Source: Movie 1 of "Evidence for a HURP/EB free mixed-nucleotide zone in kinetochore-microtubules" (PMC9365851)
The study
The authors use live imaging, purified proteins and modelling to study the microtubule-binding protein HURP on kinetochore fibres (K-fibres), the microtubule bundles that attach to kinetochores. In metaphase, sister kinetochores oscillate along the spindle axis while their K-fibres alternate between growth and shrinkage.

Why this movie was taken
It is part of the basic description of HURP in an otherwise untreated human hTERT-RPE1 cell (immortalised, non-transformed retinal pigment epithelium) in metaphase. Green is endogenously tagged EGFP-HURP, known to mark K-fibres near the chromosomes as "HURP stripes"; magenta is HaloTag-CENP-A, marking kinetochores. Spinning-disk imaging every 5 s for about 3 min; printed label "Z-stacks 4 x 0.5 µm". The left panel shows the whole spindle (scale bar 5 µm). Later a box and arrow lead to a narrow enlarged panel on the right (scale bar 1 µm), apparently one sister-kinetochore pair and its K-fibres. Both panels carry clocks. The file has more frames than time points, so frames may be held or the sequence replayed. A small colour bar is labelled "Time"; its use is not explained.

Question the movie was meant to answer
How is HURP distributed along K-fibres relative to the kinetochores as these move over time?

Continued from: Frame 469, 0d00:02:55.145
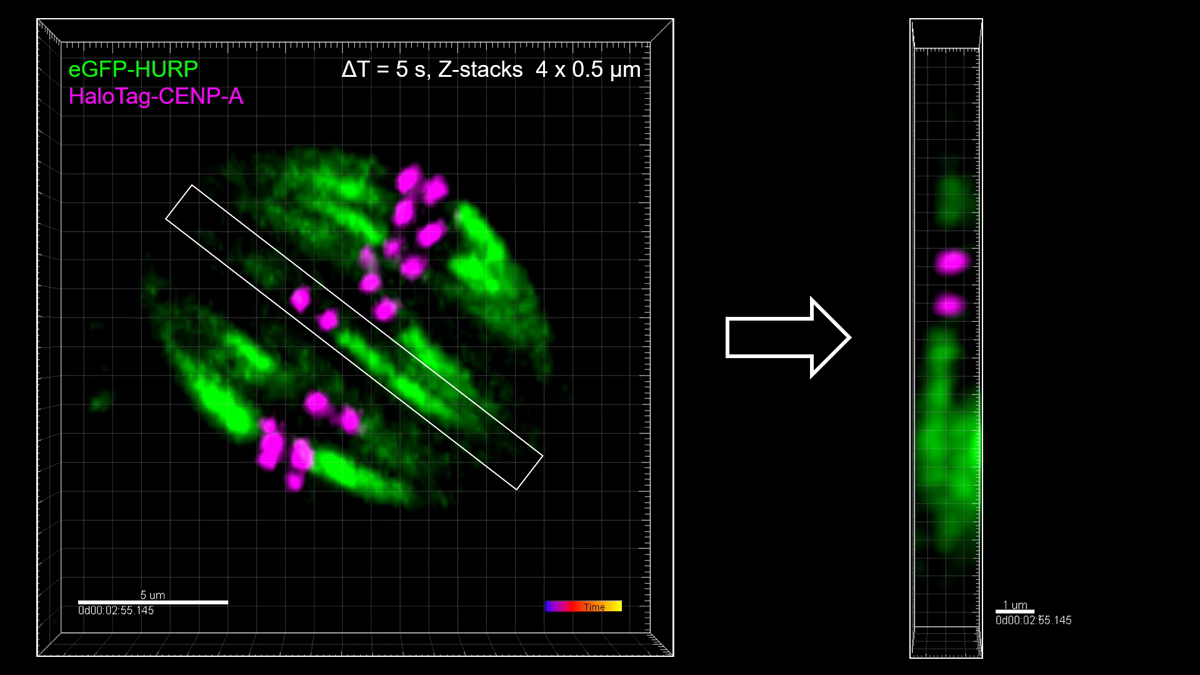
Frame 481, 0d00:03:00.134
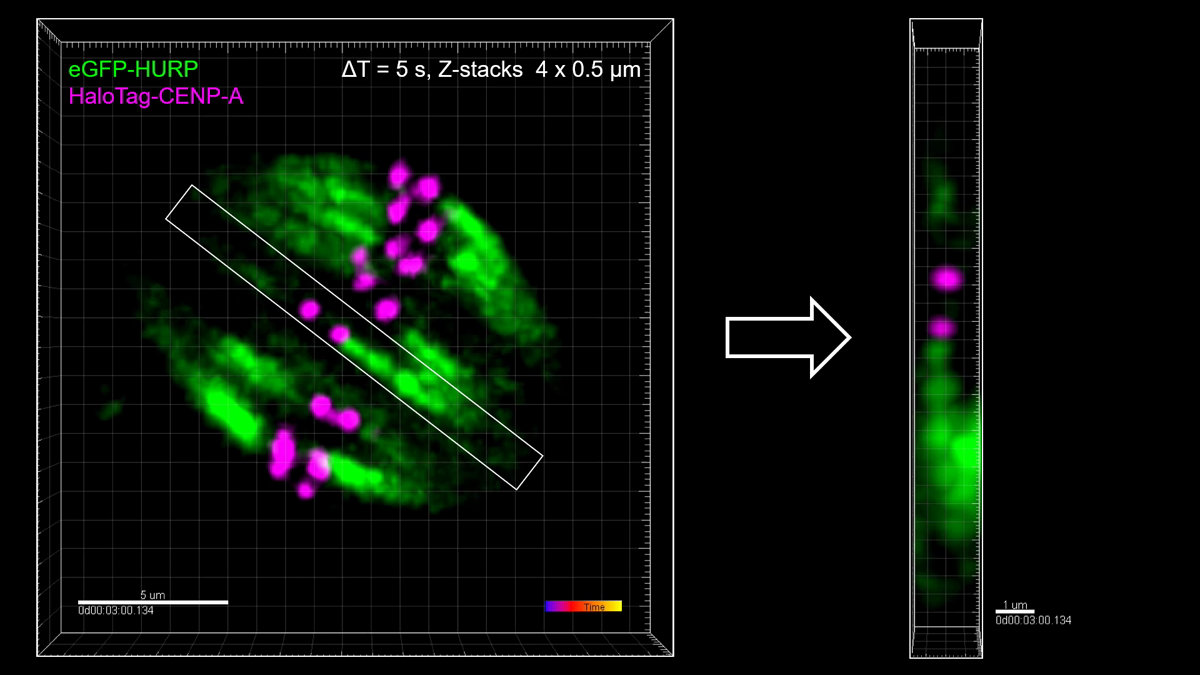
The singled-out pair carries on past its reversal, and its leading kinetochore reaches the HURP-coated part of its fibre. In 5 s the leader moves about 0.6 µm and its sister about 0.45 µm, so the pair stretches from about 1.1 to 1.3 µm, as expected if the leader's shortening fibre pulls harder than its sister's yields.

The leader closes the remaining gap and abuts the stripe, whose inner end and body stay nearly in place. The fibre has therefore probably lost its HURP-poor tip rather than drawn the stripe poleward. Behind the pair, the faint stripe stays back and dims, so the HURP-poor stretch widens to roughly 1.5 µm, probably new lattice, although defocus could exaggerate it.

Elsewhere, the outer kinetochores move about 0.3–0.5 µm, in opposite directions at the two edges, and the strong stripe shifts with its kinetochores. Spindle rotation explains much of that, but little of the central pair's travel, since rotation moves structures near the centre least.

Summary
K-fibres hold chromosomes between the spindle poles and grow or shrink at their kinetochores. HURP marks the few micrometres of fibre nearest the kinetochores and fades towards the poles. The second pass replays the same data, so it adds detail but not independent evidence. The spindle's HURP signal falls by about 40% in 3 min, probably mostly by bleaching.

The singled-out central pair first travels one way, reverses at about 10–20 s, and reverses again at 40–50 s. It turns slowly between about 70 and 95 s, then reverses at 115–125 s and at 155–170 s. During travel, the leading kinetochore usually closes on or abuts its HURP stripe, probably as its fibre shortens into HURP-coated lattice. The trailing kinetochore leaves its stripe behind, opening a HURP-poor stretch of about 1–3 µm, probably new lattice. Dim HURP later appears in such stretches, notably at 45–50, 70–90 and 150–165 s. Other files move out of step, sometimes in opposite directions, so uniform drift cannot explain the pattern. The cell remains in metaphase throughout.

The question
The movie answers this partly: clearly for the singled-out pair, less so for the whole spindle. HURP does not keep a fixed distance from the kinetochore. On apparently shrinking fibres it extends to the kinetochore, while on apparently growing fibres a gap separates them. At 30 s one sister abuts its stripe while the other faces the arrowed gap. The 60 s and 135 s frames show this with the roles exchanged, and 110 s and 180 s resemble 30 s. At 155 s the bright stripe lies about 3 µm behind its kinetochore. A second untreated cell from the same study shows similar arrowed gaps. Growth and shrinkage are inferred from movement because tubulin is unlabelled, and they are net changes, since human K-fibres mix growing and shrinking microtubules (PMC4457160). Late loading fits best, because gaps brighten in place while total signal is flat or falling, but the thin slab, saturation and focus changes limit certainty about it.

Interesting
First, the leading sister turns before its partner at each reversal, so the pair closes and then stretches, at 15–20, 45–50, 75, 120–125 and 160–165 s. The shrinking fibre may initiate switching. In tracking of many human pairs the leader switched first in 54% of events and the trailing sister in 35% (PMC4764575), so five turns of one pair sampled every 5 s cannot make this a rule. Faster three-dimensional tracking of many pairs, with altered centromere stiffness, could test it.

Second, gaps fill over roughly 10–30 s after the lattice appears. HURP may bind slowly, or may avoid newly added GTP-tubulin lattice. Its half-time of recovery after bleaching in HeLa spindles, about 25 s (PMC10361663), is similar, so slow exchange could suffice; HURP also moves along spindle fibres in that work. The delay is moderately sure, the cause a guess. EB protein co-imaging, which the same study also filmed, with local FRAP and purified HURP on GTP-like versus GDP microtubules could separate these.

Third, the central pair's two stripes differ: one stays stronger through most reversals, including at 180 s, while the other fades much more than the spindle as a whole. The fibres may differ in microtubule number or HURP capacity. Confidence is low, since the fading fibre may be leaving the slab. Full-volume imaging with labelled tubulin would tell.

